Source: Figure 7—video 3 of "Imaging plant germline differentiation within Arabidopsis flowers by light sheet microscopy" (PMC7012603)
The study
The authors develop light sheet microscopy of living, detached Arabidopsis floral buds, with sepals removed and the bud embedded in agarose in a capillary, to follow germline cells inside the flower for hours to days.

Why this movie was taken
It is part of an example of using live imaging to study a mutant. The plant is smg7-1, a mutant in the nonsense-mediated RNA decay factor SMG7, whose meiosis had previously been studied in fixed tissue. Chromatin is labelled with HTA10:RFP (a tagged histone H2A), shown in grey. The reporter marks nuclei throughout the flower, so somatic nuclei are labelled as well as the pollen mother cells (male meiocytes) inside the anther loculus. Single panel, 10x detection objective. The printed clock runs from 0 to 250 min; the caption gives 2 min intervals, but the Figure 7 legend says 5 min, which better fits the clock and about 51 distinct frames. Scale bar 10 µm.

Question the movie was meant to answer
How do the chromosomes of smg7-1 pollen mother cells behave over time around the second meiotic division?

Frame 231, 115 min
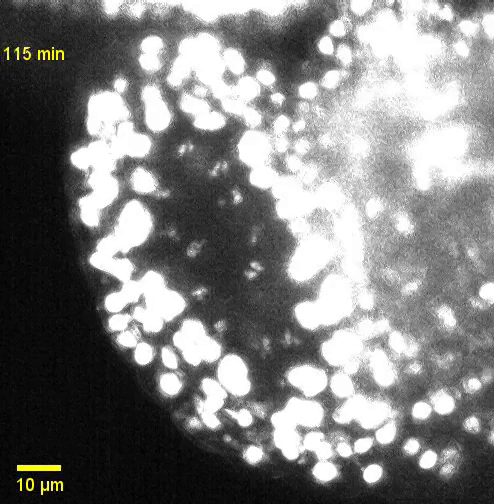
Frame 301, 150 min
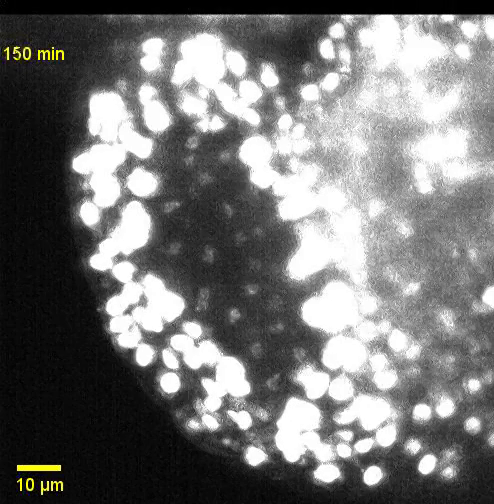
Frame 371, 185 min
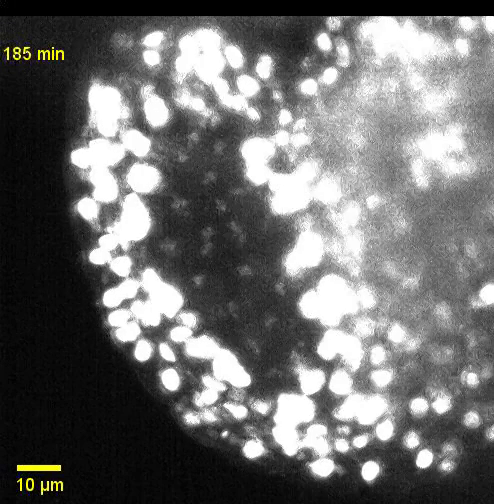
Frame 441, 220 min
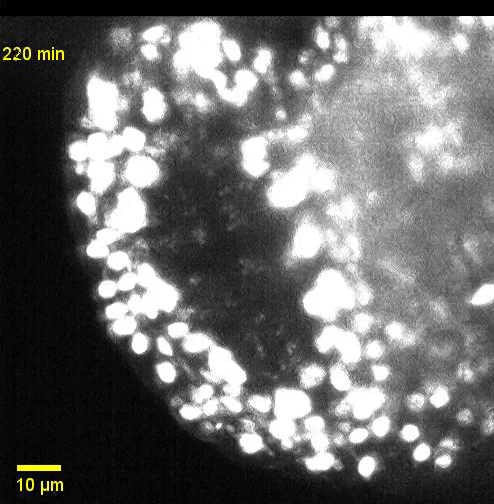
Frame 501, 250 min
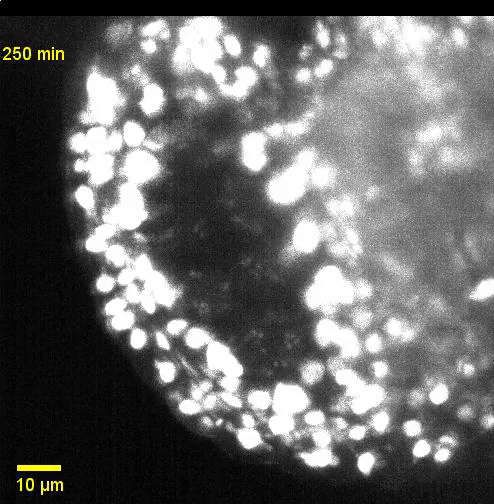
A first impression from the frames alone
Chromatin relaxes after meiosis II, then condenses a third time across the loculus. Frames: dim, rounded nuclei at 155-170 min become clumped at 175 min and compact groups by 180-185 min at many sites, while wall nuclei barely change. Two earlier divisions are seen in the same field (anaphase at 55 and 140 min). Knowledge: chromatin should stay relaxed after meiosis II, and smg7 was described from fixed cells as stalled in an anaphase II-like state. Inference: exit begins and is then reversed, so the fixed phenotype may pool several moments of a repeating cycle. Extra spindle cycles are already reported for smg7-6, so the main value here is direct chromatin evidence in smg7-1.

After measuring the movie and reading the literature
Chromosomes condense a third time after meiosis
In one anther chamber of a plant mutant for the gene SMG7, the nuclei formed after meiosis relaxed briefly and then condensed their chromosomes again, as the source paper itself reports for this movie.

Meiosis should end after two divisions, leaving four nuclei with relaxed chromatin. What drives the event described here was not tested: the movie has a histone marker only, no spindle or CDK reporter, and it is a partial projection.

What is seen is a third wave of condensation in one smg7-1 loculus. Waves one and two are meiosis I (about 25-65 min) and meiosis II (110-140 min). Fine chromatin contrast then falls to 0.23-0.24 at 160-170 min, as low as in interkinesis, and climbs to 0.36 at 180 and 0.37-0.38 at 190-195 min. Chromatin bodies shrink from 6.1 um2 at 170 min to 3.1 at 205. Viewed one by one, 8 of 10 nuclei compact in place by 175-185 min, one is weak and one fades. Automatic tracking agrees but is noisier: 9 of 16 sites shrink by more than 20%, against 0 of 8 and 0 of 9 in two overlapping interkinesis windows and at most 3 of 25 in any wild-type window after meiosis II. Entry to meiosis II, a known event, gives 8 of 13 and 12 of 14. Direction of change alone is not significant (12 of 16, p=0.08) and varies with the window. Seven of 23 peaks were lost. Wall contrast and wall correlation were steady during the onset.

Neither of two wild-type movies shows recondensation, although they cover only 30-40 min after meiosis II. The single other smg7-1 movie does not show it either: chromatin stays condensed from about 60 to 205 min, then relaxes. So the claim is one of two smg7-1 loculi.

The event is the stated result of this movie. The paper says that in one loculus cells entered telophase II, recondensed after about 25 min and formed 'anaphase III' figures, unseen in fixed tissue. Figure 7, bottom row, shows it, corresponding by eye to clock 110, 140, 170 and 200 min. A later paper filmed up to four extra spindle cycles in the weaker smg7-6 allele and described condensation cycles. The direct chromatin evidence in smg7-1 that the first reader valued is therefore already published here.

The wider idea that the fixed-cell arrest pools moments of a repeating cycle is only partly backed. One extra round is visible, a fourth cannot be called, and the other loculus shows a genuine long condensed state. Its late relaxation is a small loose end: the text read does not mention it, tracked sites there change little after 215 min, and a shift of plane was not excluded.

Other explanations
1) Other nuclei entering the partial projection through axial drift (about 4%): 8 of 10 sites compact in place, wall correlation is normal for 165-185 and lateral shift is under 3 px. Against that, 7 of 23 peaks are lost, some nuclei fade, and wall correlation is slightly lower for 180-200. A z-stack would be needed to exclude it for each cell.
2) Display or bleaching (under 1%): fixed display, no bleaching correction; bleaching does not shrink nuclei.
3) Normal post-meiotic behaviour (about 1%): 0 of 2 wild-type movies.
4) Phototoxic or dying chromatin (about 2% as the main cause, more as a contributor after 200 min, when signal is dim): not directly tested; wall nuclei look intact and the timing resembles the 32 min second interkinesis published for smg7-6.

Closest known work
Nearest: PMC7012603 (source, opened), the same event in the same movie, in text and figure; nothing about the event itself is left as new, only the measurements. PMC8509889 (opened): smg7-6, live tubulin, up to four extra spindle cycles, second interkinesis 32 min, chromatin condensation/decondensation cycles described; differs in allele and marker. PMC4752240 (opened): tdm1 attempts a third division; smg7 null listed as anaphase II arrest. PMC6232500 (opened): smg7-1 and smg7-7, fixed, anaphase II arrest. PMC13284301 (opened): SMG7, eIF4A and TDM1 in meiotic bodies and meiotic exit; passages read do not describe smg7-1 recondensation.

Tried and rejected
Fine/coarse contrast ratio as a stage score: high for any dim scattered signal. A fourth cycle at 205-250 min: contrast drifts from 0.37 to 0.26 and area from 3.1 to 4.8 um2 with no clear trough; not callable. Recondensation in video 2: none after its late relaxation. Display, bleaching and lateral drift as causes: rejected. Constant number of bodies as evidence against drift: dropped, because some detected peaks are wall edges.

